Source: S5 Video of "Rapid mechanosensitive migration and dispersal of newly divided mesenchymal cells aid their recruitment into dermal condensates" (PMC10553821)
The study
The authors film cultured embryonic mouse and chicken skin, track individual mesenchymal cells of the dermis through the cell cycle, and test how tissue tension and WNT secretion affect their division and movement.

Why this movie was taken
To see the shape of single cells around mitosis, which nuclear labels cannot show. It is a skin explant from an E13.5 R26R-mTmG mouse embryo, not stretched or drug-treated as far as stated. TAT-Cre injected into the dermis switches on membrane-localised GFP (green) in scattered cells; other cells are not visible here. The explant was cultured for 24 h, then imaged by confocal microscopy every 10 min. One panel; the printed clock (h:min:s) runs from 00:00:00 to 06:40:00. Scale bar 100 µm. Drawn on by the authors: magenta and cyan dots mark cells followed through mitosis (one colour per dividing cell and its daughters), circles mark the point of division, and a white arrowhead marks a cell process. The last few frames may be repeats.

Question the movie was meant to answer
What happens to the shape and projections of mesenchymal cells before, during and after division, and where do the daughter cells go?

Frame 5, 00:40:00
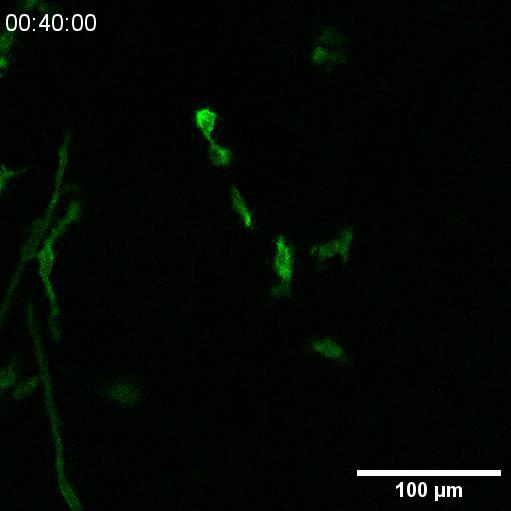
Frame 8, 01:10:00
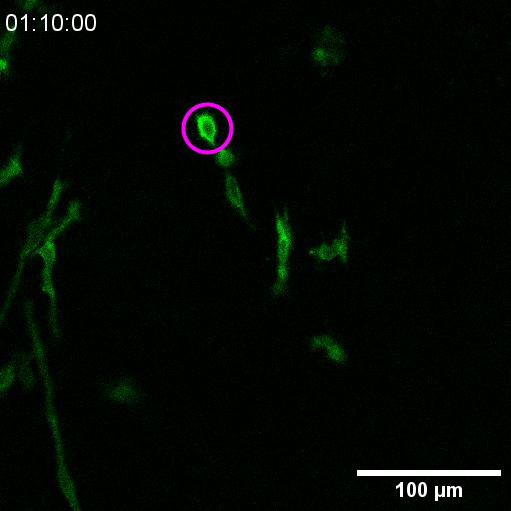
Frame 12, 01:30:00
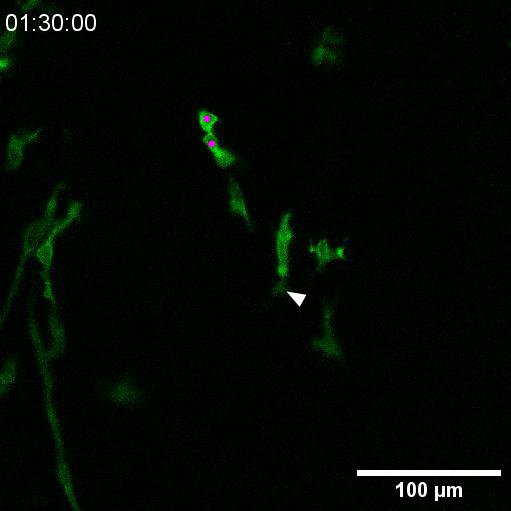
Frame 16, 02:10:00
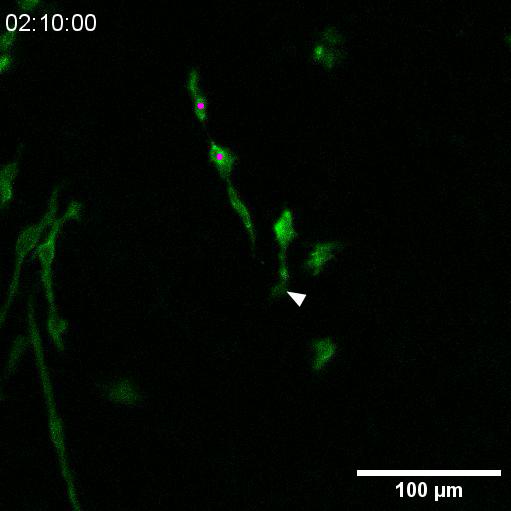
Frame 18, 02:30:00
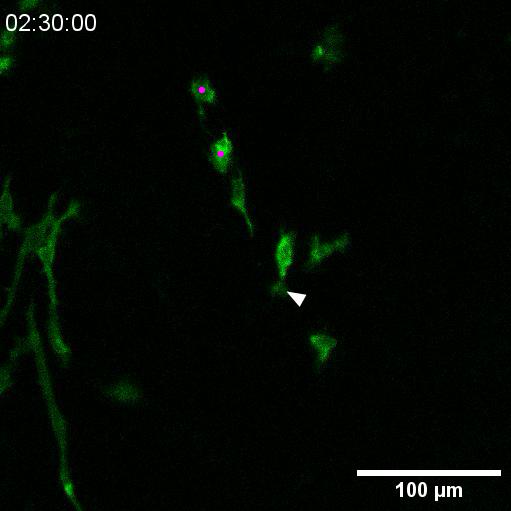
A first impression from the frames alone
The first division may have its own unmarked inherited anchor at the mother's retained lobe. Seen: the lower daughter fills the lobe by 01:50, then reverses and moves away, but her rear foot at 03:20-03:40 lies at nearly the same place as the lobe at 00:40-01:10. Her long thin rear still ends within roughly 10 µm of it up to 06:40, and she slides back toward it after 06:20. Inference: the same rule as at the arrowhead may apply, with a pre-mitotic attachment kept as a daughter's rear hold for over 5 h. The earlier notes tied this rear only to the spindle-shaped cell, not to the mother's former attachment.

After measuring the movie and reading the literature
Daughter cell's tail stays where mother's lobe was
In one dividing mouse skin mesenchymal cell, a lobe left behind by the mother was filled by one daughter, whose tail then stayed at that spot as she moved away, much like the second division that the authors marked; nothing here tests whether an anchor was passed on through division.

The test that would decide this, whether the lobe and the later foot share one depth and one surviving attachment, cannot be run on a flat membrane movie. What follows is position only.

In this mouse skin explant the first dividing cell does not round up whole. From 00:30 it draws its body up and leaves a dimmer lobe on a short neck, which stays put until division. The lower daughter flows into it, her dot within 1.4 µm of the lobe centroid at frame 17, then reverses; by 04:00 her dot is 45 µm away. A separate foot remains at the old site, 2-5 µm from the lobe's former lower edge, in frames 22-26. Drift does not explain it.

The longer claim, a hold of over 5 h, is not secured. From frame 28 the spindle-shaped neighbour lies on the same spot, so the bright knot within 3.8 µm of the lobe centroid may be partly or wholly that cell. The late slide back is one frame's excursion.

The authors' arrowheaded division serves as the visible positive case. Its foot is in place before and during division, and afterwards one daughter's tail ends there, SD 1.0 µm over frames 27-44. So 2 of 2 mesenchymal divisions in this movie, but only 2 of 4 daughters, show it; the other mother sites sampled are empty by frame 31. It was not seen in 3 of 3 chicken divisions, where the label is too dim to exclude thin processes, nor in 1 epithelial division.

The cause is untested. In both divisions the daughter's own body covered the site before her tail was left there, so a new contact or plain trailing would look the same. A neighbour not seen to divide keeps its rear foot within 2.7 µm for 3 h, so a long-held rear is not special to division. A hold on the neighbouring cell, or a lobe that is a separate dim cell, also remains possible.

The source paper already states, citing this movie, that some major processes are retained through division and followed by migration along their tracks. Retraction-fibre memory in 2D culture and process-keeping divisions of elongated mesenchymal-like cells are known. What is left as new is one unmarked second example with measured positions. An inherited anchor stays possible at about 12%.

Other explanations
1. Inherited attachment kept through mitosis: about 15%. For: 2 of 2 retained processes become a daughter's rear; same place to within 2-5 µm. Against: in both, the daughter's body covers the site in between; no adhesion label; non-dividing control equally fixed.
2. Hold on the neighbouring spindle cell: about 15%. For: it touches the lobe in frames 1-3 and from 16, and covers the foot from 28. Against: foot separate in frames 22-26; the lobe kept its place when the spindle cell drew away in frames 5-6; arrowheaded case has no such visible labelled neighbour.
3. Lobe is a separate dim cell overlapped by mother then daughter: about 10%. For: dimmer than the mother, two-toned frames 12-16, one more body later than a simple count gives. Against: frames 1-4 show one cell pinching with a tapering neck; no separate lobe visible in frames 18-21.
4. Drift, freezes or drawn marks: under 2%.

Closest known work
Nearest: PMC10553821, the source (passages read): process retention and migration along tracks, from this very movie. Left as new: only that the first division has an unmarked second example, with positions measured, n = 1.
PMC7614879 (passages read): in 2D cultured epithelial cells, retraction fibres are a memory of interphase shape and daughters re-occupy the mother's footprint; respreading, not a later trailing hold.
PMC7619237 (passages read): elongated endothelial and mesenchymal-like cells keep processes through division; I found no tracking of a daughter's rear in those passages.
PMC4872764 (passages read): elongated division in 3D collagen, set by confinement; over 95% of dividing HT1080 withdrew protrusions, which differs.
Abstract openings only: PMC10104879 (mitotic integrins bind matrix but are not reinforced), PMC8257581 (cells guided by their own long-lived path).

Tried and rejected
Tests the claim needs but that cannot be run: z-depth of lobe and foot, adhesion or matrix label, many mTmG divisions. Drift as cause: rejected. Late slide back: one-frame excursion. Whole-cluster intensity to count cells: inconclusive, 119-186 thousand. Half-max foot area: inconclusive, 55-110 µm2 before and after, so it does not prove the foot is smaller than the lobe. First windows for the arrowhead foot were misplaced and replaced by a check. Chicken movie: label too dim for thin processes.

